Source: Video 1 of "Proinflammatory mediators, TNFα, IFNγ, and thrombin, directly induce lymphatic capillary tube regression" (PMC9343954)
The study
The authors culture human dermal lymphatic endothelial cells (LECs) in three-dimensional collagen or fibrin gels in serum-free, defined medium, and test how added factors and drugs affect how the cells organise.

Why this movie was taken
It is part of the basic description of the assay. Single LECs were suspended (2 million cells/ml) in a fibrin gel containing fibronectin, under medium with five factors (FGF-2, SCF, SDF-1α, IL-3 and insulin). The four-drug mixture FIST (forskolin, IBMX, SB239063, tubacin), used in other movies, was not added. No inflammatory mediator was added. One field, monochrome transmitted light, no fluorescent marker; cells lie at different depths, so some are out of focus. 10x objective, one image every 10 min, stated to cover 0-48 h, played at 12 frames per second. No clock or scale bar is visible in the frames supplied. Some frames of the file are repeats, so frame number is only a rough guide to time.

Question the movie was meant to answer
How do LECs in a fibrin gel behave, in shape, movement and arrangement, over the first two days with the growth factors alone?

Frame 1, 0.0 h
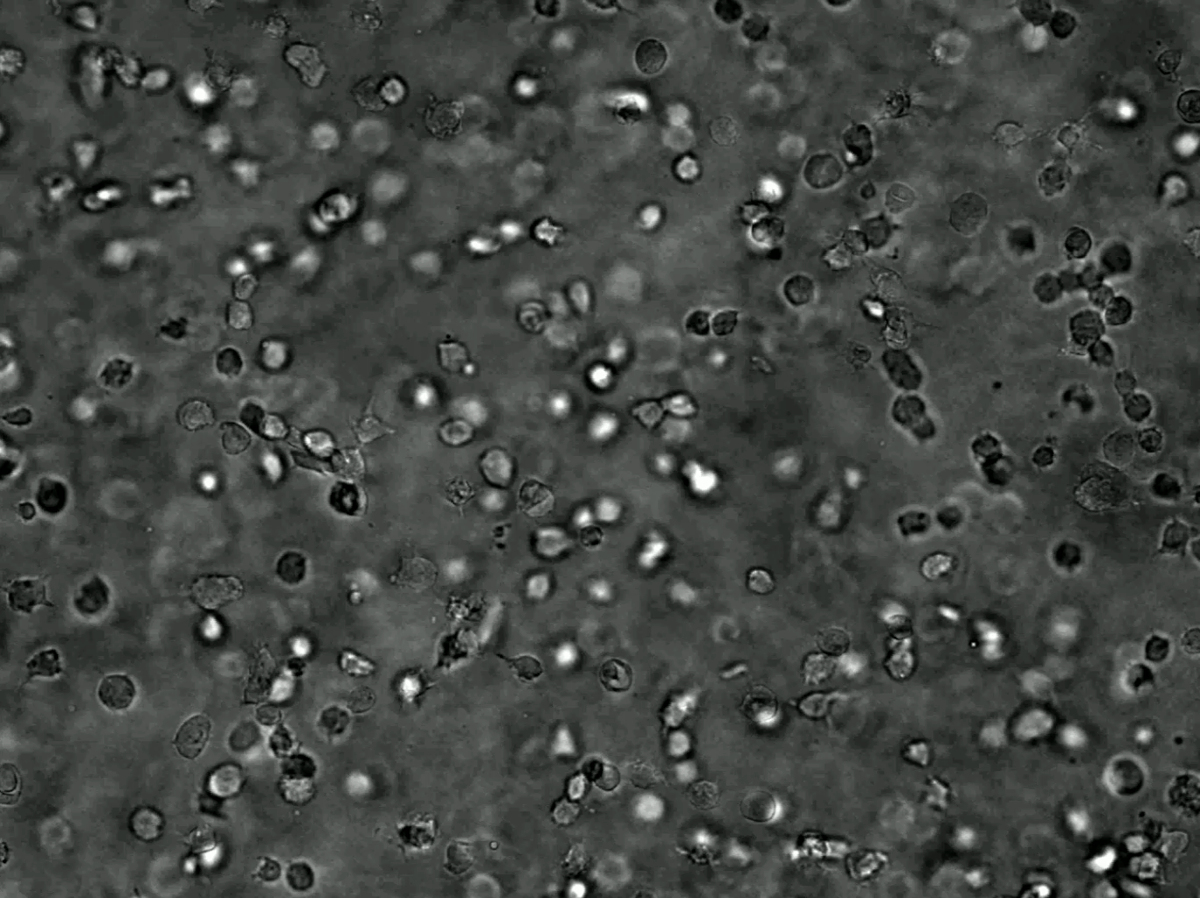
Lymphatic endothelial cells line lymphatic vessels in the body, joined to each other by VE-cadherin junctions and anchored to matrix by integrins. Here they have been separated and trapped inside fibrin, the provisional matrix of a clot. In other work, endothelial cells grip fibrin and fibronectin through integrins such as αvβ3 and α5β1, push out actin-driven protrusions, pull on the fibres with actomyosin and join neighbours into cords that may hollow into tubes. Membrane MMPs, chiefly MT1-MMP, clear tunnels for such tubes (PMC9441561); plasmin may add little here, since a related serum-free assay used plasminogen-depleted fibrinogen and the plasmin inhibitor aprotinin (PMC3877341). The five factors together are reported to drive human endothelial tube formation and sprouting in collagen or fibrin (PMC9441561). The movie asks how far LECs get with those factors and without FIST.

At the start the cells are mostly still round, as expected of cells recently detached and not yet pulling on matrix in a polarised way. A minority have already begun to engage the gel, with short spikes or tapered processes around their bodies. Many cells sit alone, but others touch in pairs, short rows and small clumps. These contacts probably reflect chance proximity or incomplete separation at seeding, since one frame cannot show whether the cells migrated together or formed junctions. No connected network or lumen is evident.

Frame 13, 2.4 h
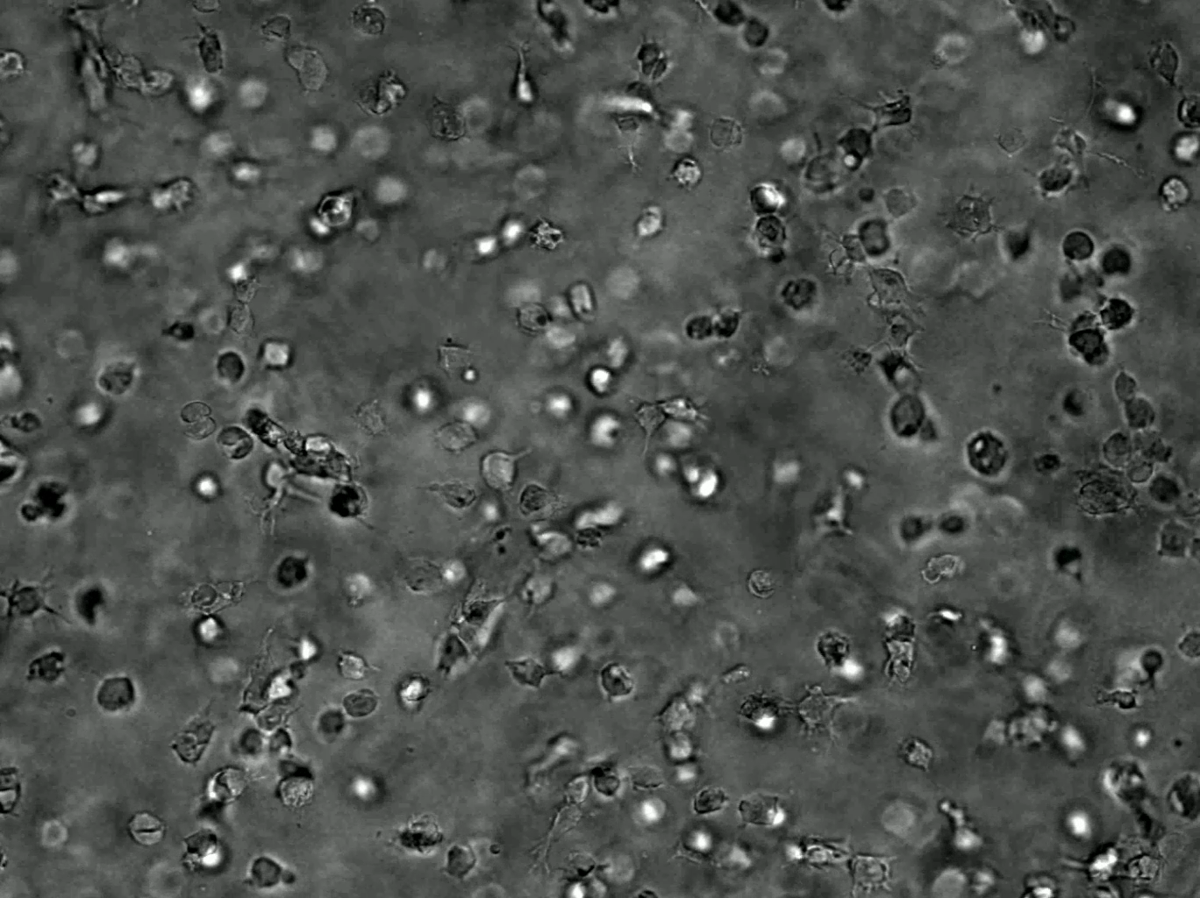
The LECs are moving from passive suspension to active exploration of the fibrin. From about 1.2 h, many formerly round cells send out thin, sometimes branched processes, and several have become spindle- or star-shaped, though many others stay round, so the response is not synchronous. The processes are probably actin-driven and held by integrins on fibrin and fibronectin. They are also provisional: one lone cell extends a long, fine process by 1.6 h and has largely drawn it back by 2.4 h, as expected if weakly anchored protrusions fail.

Most cell bodies have barely travelled. Thin processes can probably slip between fibrin fibres, whereas a body must cut or deform them, so probing would come before migration. One row of touching cells, present from the start, keeps its place and length while its members flatten against each other. A cell just below it becomes spindle-shaped and puts a branched process out into open gel by 1.8-2.4 h, while a tapered cell beside the row draws in its extensions. The row therefore owes more to seeding than to assembly; junctions cannot be seen, and no network has formed.

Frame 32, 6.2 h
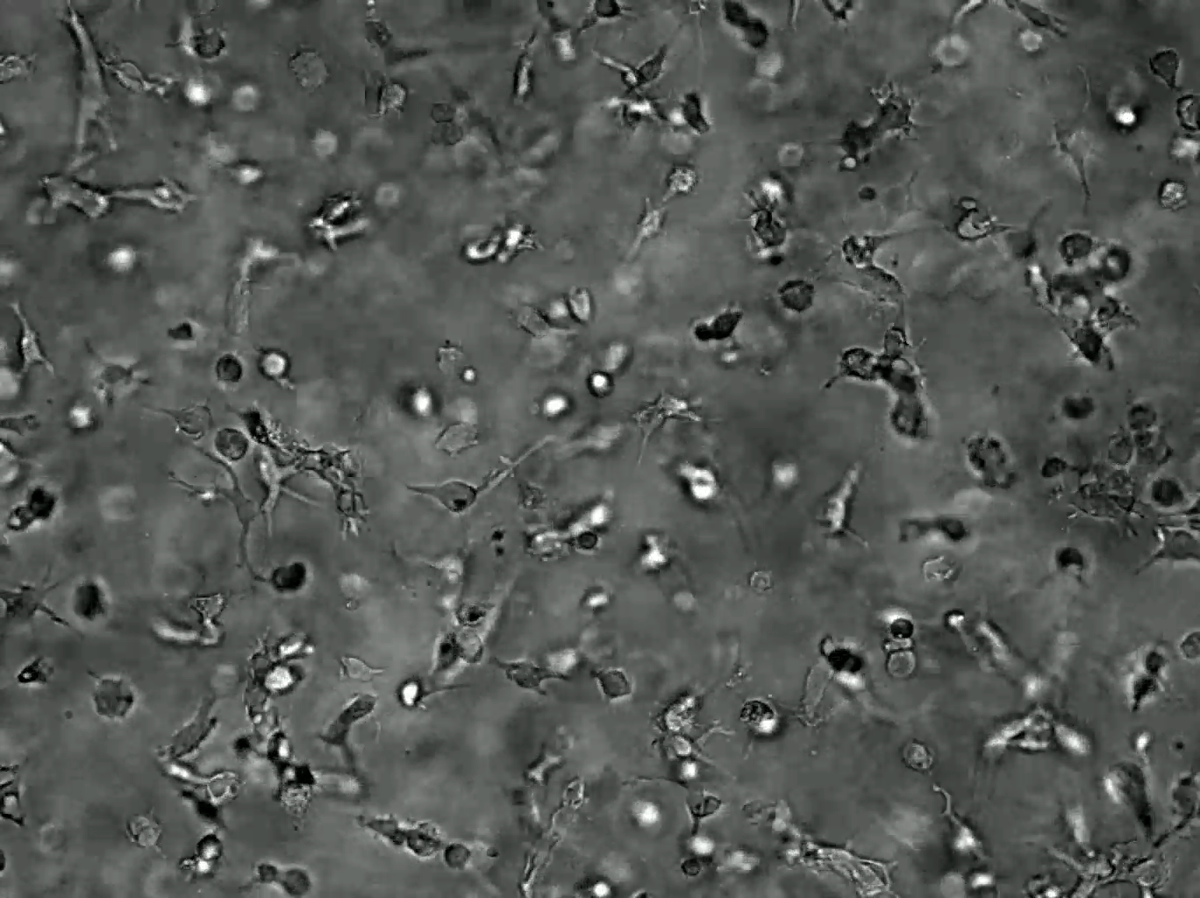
The LECs are shifting from brief probing to sustained elongation, and some now reach across the gaps between them. Many more are spindle-shaped or branched, with processes several cell diameters long, though a substantial round population remains. The spindle cell below the existing row sends a long process down to the level of a round cell by 3.4-4.0 h, then draws most of it back by 5.4-6.2 h. Meanwhile a neighbouring star-shaped cell, spreading from about 4.4 h, grows a process along a similar course that curves into the same round cell by 6.2 h. Elsewhere a spindle cell points a process at another round neighbour from 3.0 h and is still doing so at 6.2 h, although contact between them is not clear. Extensions that last probably reflect maturing integrin adhesions and microtubule support, with actomyosin tension along them.

Reach still outpaces travel: the row and several round cells stay near their starting places, while the row's edge turns ragged with short protrusions. Another clump roughens between 3.6 and 4.4 h, so cell contact does not stop matrix probing. Short chains are appearing, but whether cells are guided by matrix tension, by secreted cues or by chance encounter is unresolved. Junctions cannot be seen, and neither a continuous network nor a lumen is evident.

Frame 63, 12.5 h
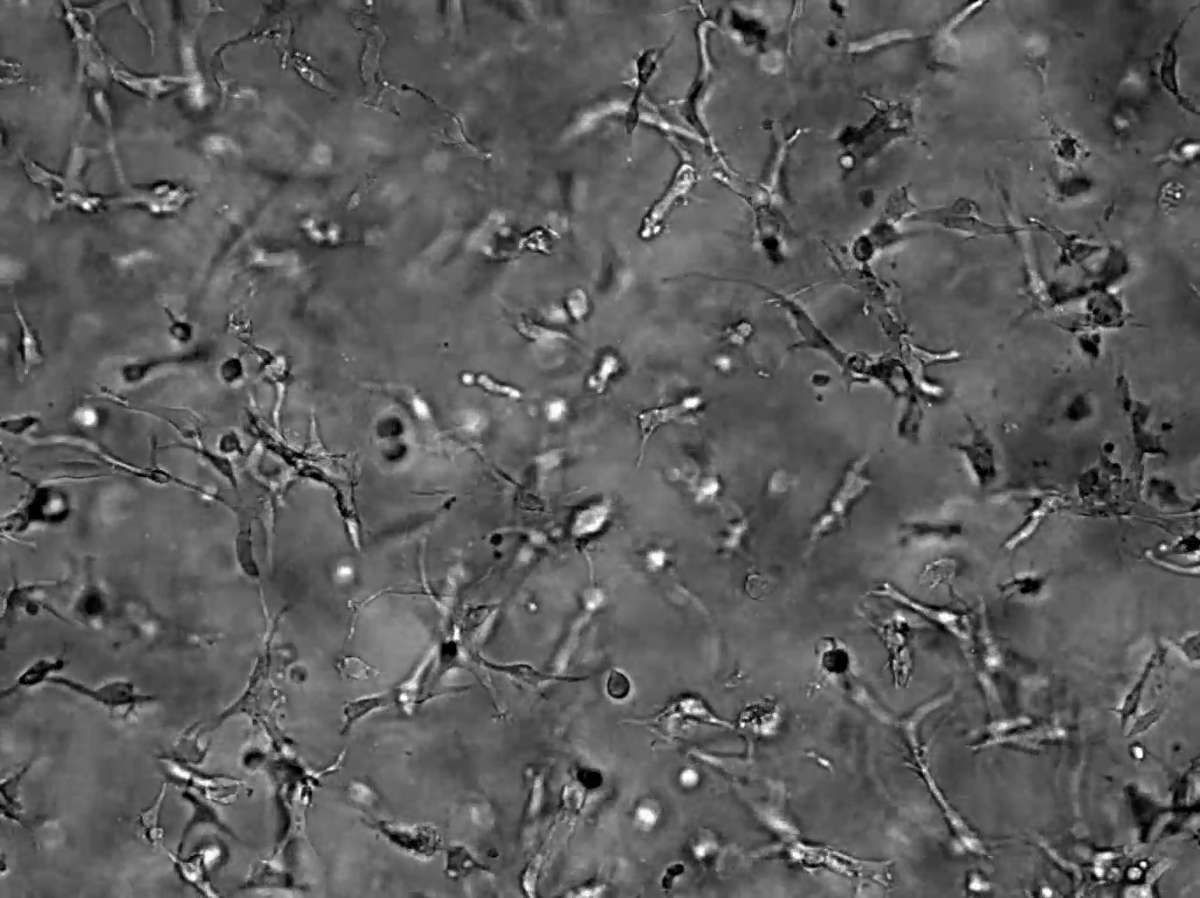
The LECs are moving from pairwise contacts to multicellular, branching cords, although these remain separate islands within the fibrin. Near the top, processes from several cells lengthen from about 8.8 h and converge on one node by 9.8 h; by 12.5 h this has become a branched assembly several cells long. The earlier row becomes a branching hub: its outer end extends from about 7.2 h, and long spindle cells lie alongside it by 9.2 h. The round cell approached from beside the row has become elongated by 12.5 h, with a fine strand leading on to another group.

Many fewer cells are round, so the late responders are catching up. Probably pericellular proteolysis now opens paths wide enough for bodies, while contacts under tension persist and retracted processes do not. Cells may also follow fibres aligned by neighbours' traction.

Some cells remain round, and one small group turns beaded at 10.4-11.4 h, possibly blebbing or dying. Some strands are thick and smooth, but neither lumens nor junctions can be established here.

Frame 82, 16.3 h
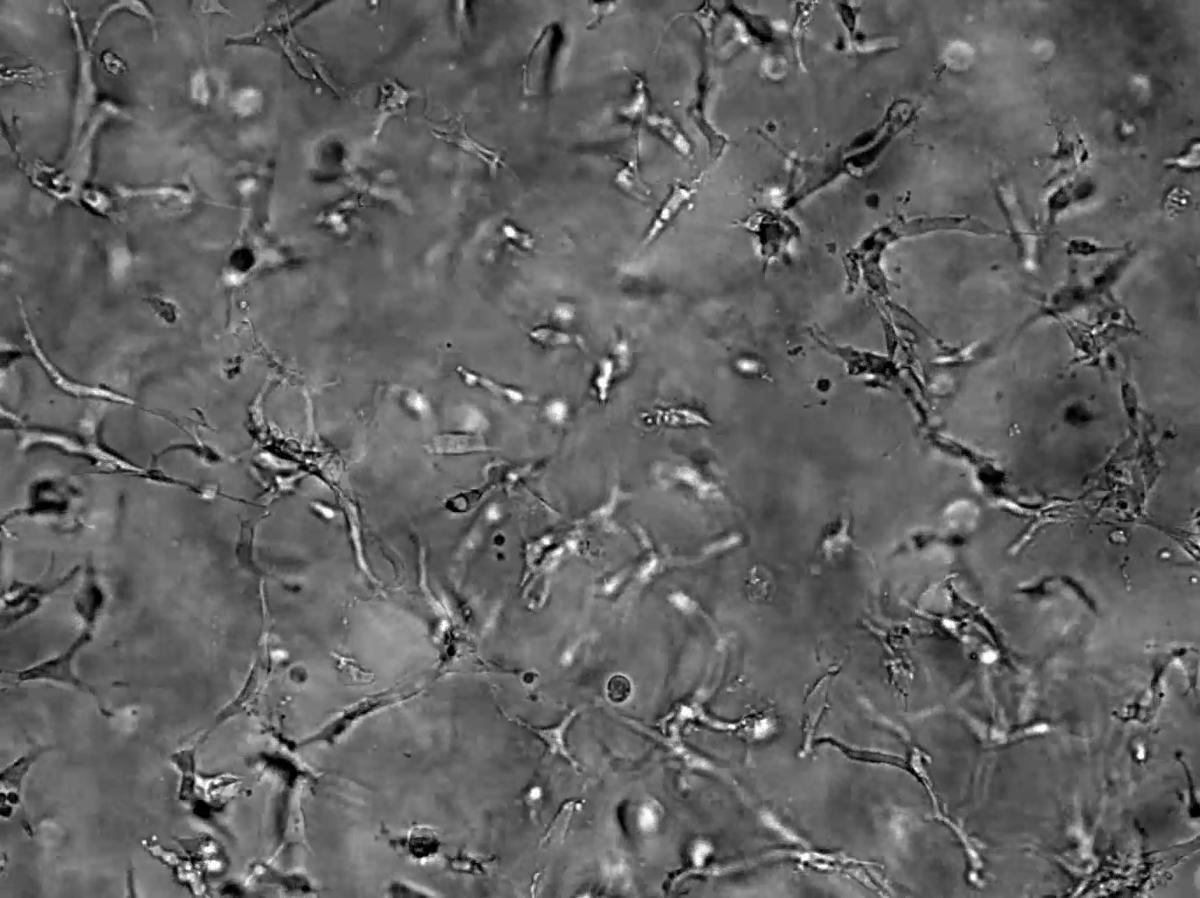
The LECs are now joining separate cords into longer ones while dropping some of the links they had made. On the right, the branched group and the cluster beyond it, separated at 12.5 h, are bridged by a strand from about 13.7 h. That strand persists and thickens into a winding multicellular cord by 16.3 h, probably as cells follow a path already opened in the fibrin. Lower down, a long cell spans from the star-shaped group toward the lower-left cords by 16.3 h.

The links are still negotiable. The upper assembly loses its connection to a neighbouring cell between 15.7 and 16.3 h, and that cell now lies against a thick elongated one. The left hub stays put, like an anchor, while a process it sends out at 13.7 h does not last and its lower branch lengthens. Above it, an elongated cell gives way to a granular trail by 13.7 h, either membrane left by a departing cell or fragments of a dying one. Some cells remain round, and lumens remain unproven.

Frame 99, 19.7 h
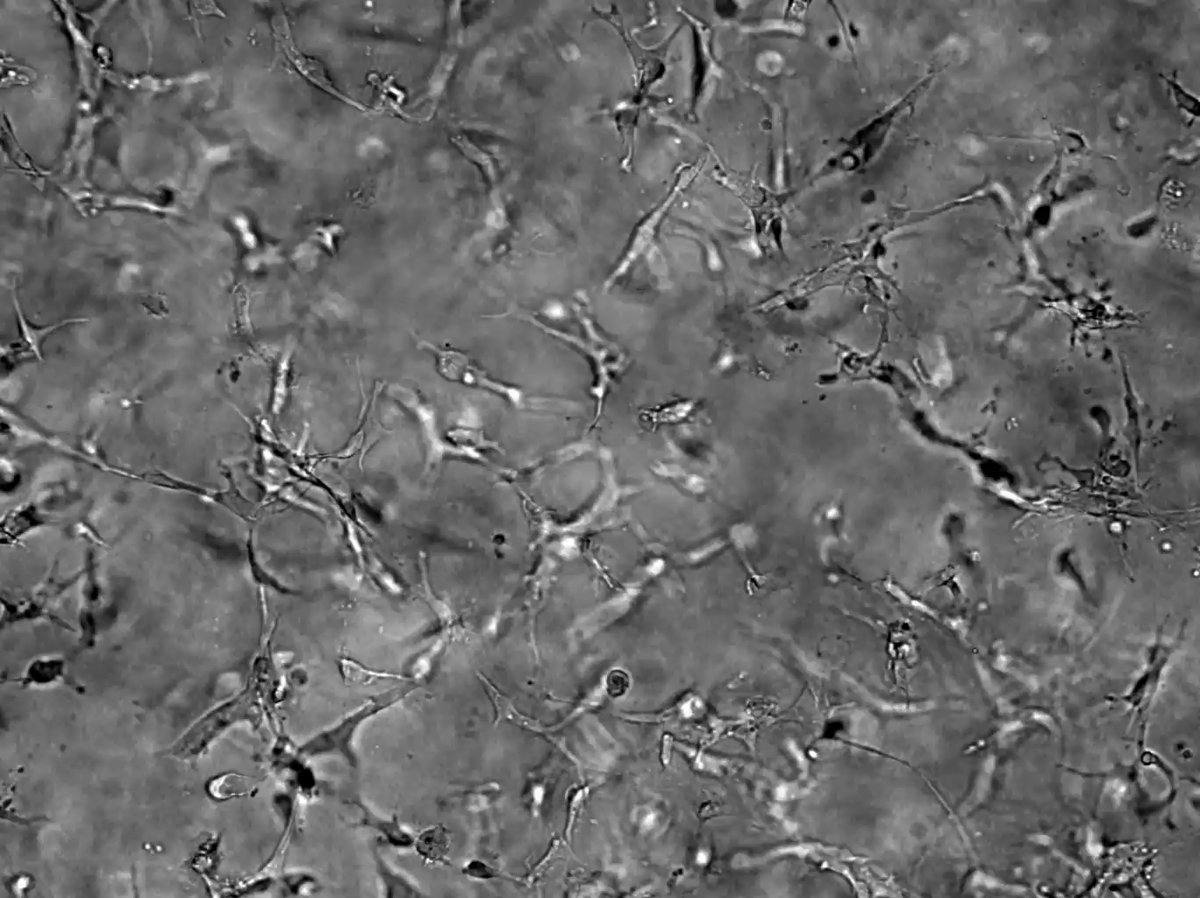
The LECs are closing some branches into a mesh while continuing to trade connections elsewhere. In the centre, a compact cell beside the clustered cells gives way to an elongated strand by 18.5 h. The strand meets the group by 19.1 h, and by 19.7 h the branches form a loop around a patch of gel. This is a mesh opening between cords, not a lumen, and strands crossing at different depths could contribute to it.

The left hub's lower branch reaches the star-shaped group by 16.9 h but separates again by about 18.5-19.1 h, while a cell body appears nearer the lower-left cord. Probably cells migrate along such bridges, and a link fails when traction exceeds its adhesion.

On the right, the cord's lower part becomes thick and smooth as its upper part thins to fine strands, perhaps because cells have moved along it. One cell stays round despite a neighbour's process touching it since 16.9 h, so contact alone does not trigger spreading.

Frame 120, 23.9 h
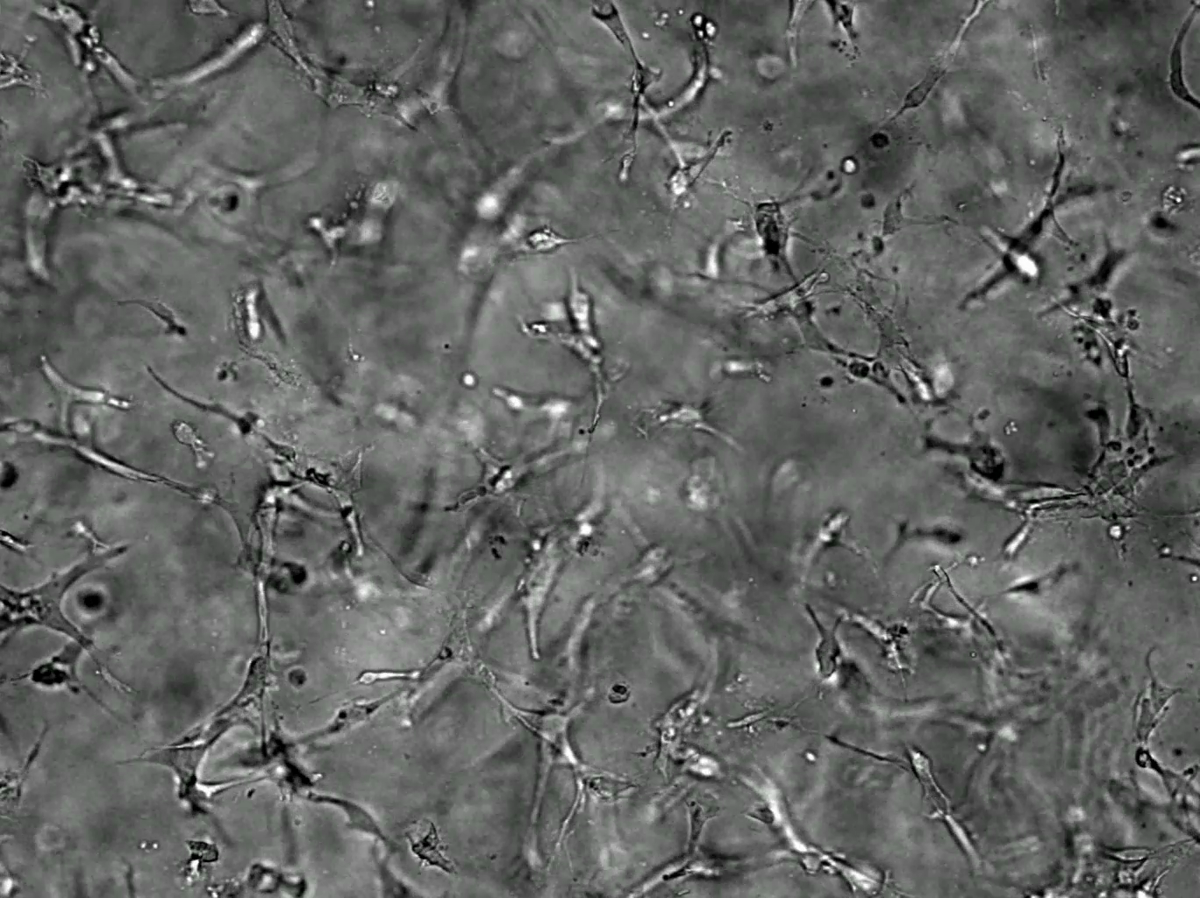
The LECs are remodelling their cords as fast as they extend them, so a day without the drug mixture has produced a shifting set of branches, not a settled network. The central mesh loop opens on one side by 20.5 h, under an hour after it closed, and is only separate strands by 23.9 h. The thick, smooth cord on the right narrows in the middle and parts by 20.7 h, is bridged by thin processes at 21.1 h, is thick again by 21.9 h, and loses its middle once more by 23.9 h, with a compact cell body beside the gap. So fast a cycle suggests that a few elongated cells span it under tension, let go and re-enter the same track, though movement out of focus could contribute.

Other links hold: a straight strand joins the left hub to the lower-left cord by 20.5 h, thickens and persists to 23.9 h. In contrast, the hub's lower branch stretches a long process toward the star-shaped group until 23.3 h, then draws it back. A blunt, smooth process at upper left lengthens steadily from 20.5 h, but no lumen is demonstrable.

Lower right, a cell with a long, thin process appears to shift its body along it, is compact at 22.3-22.9 h and spindle-shaped again by 23.9 h, consistent with processes pioneering paths. The persistently round cell collapses between 21.3 and 21.7 h into a smaller, dense remnant, so it probably died without ever spreading.

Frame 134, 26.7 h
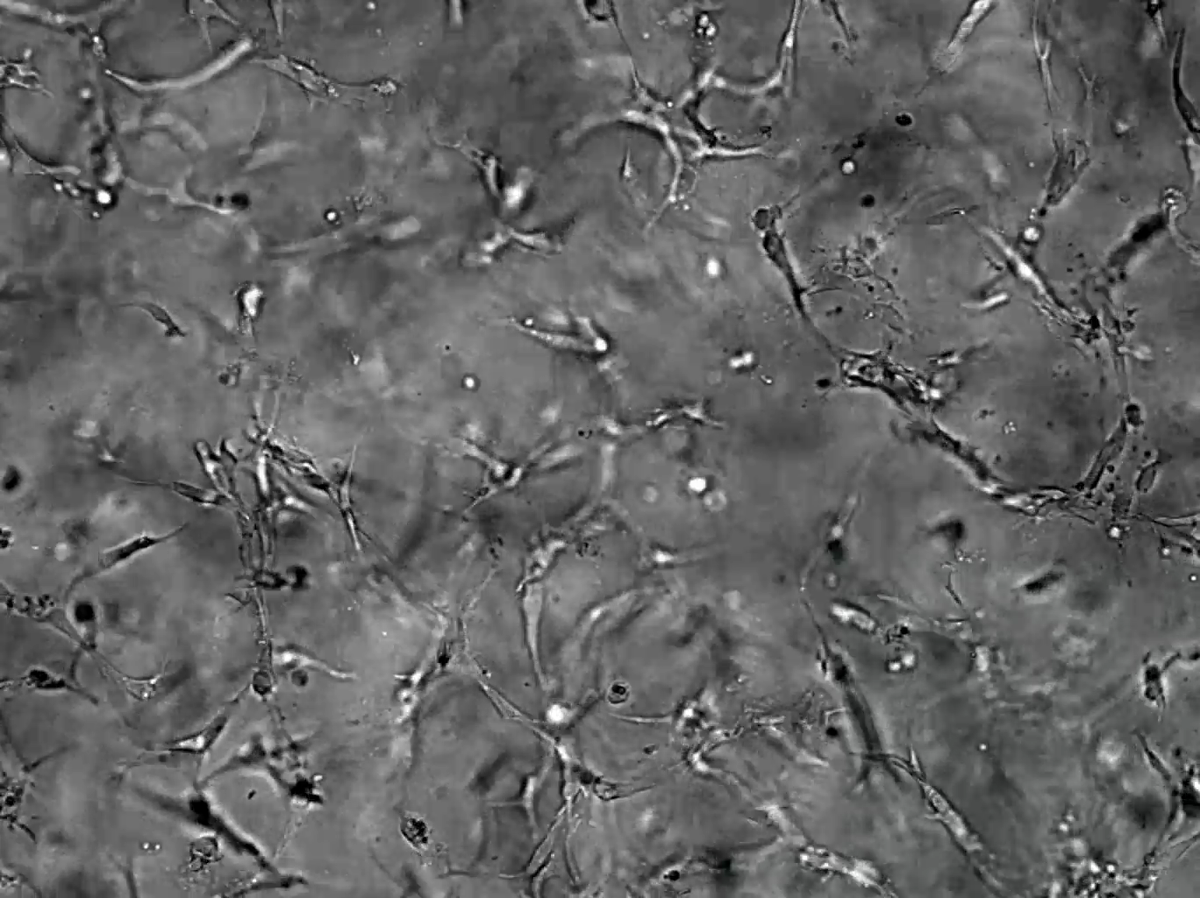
The LECs are concentrating into fewer, denser cords while most single branches stay provisional. On the right, the cord that had lost its middle is bridged again by 24.3 h; gaps reappear at 24.9 and 26.3 h, yet it runs as one long cord by 26.7 h. Cells probably re-enter a track already opened in the fibrin, though movement through focus could add to the gaps.

The left hub's long outer arm shortens between 24.3 and 25.7 h as spindle cells bunch at the hub. The star-shaped group below loses its link to the lower-left cells by 25.5 h, but a diagonal cord from the hub reaches it from about 26.1 h, so one connection is exchanged for another. In the centre, one cell keeps probing leftward but loses its long opposite process after 25.9 h, suggesting tail retraction during migration. At the top, a branched assembly spreads smooth arms, then drops its leftward link after 26.3 h.

Lower right, two elongated cells line up end to side from about 25.1 h and look like one thick cord by 26.7 h, although they lie at different depths, so contact is uncertain. No lumen is demonstrable.

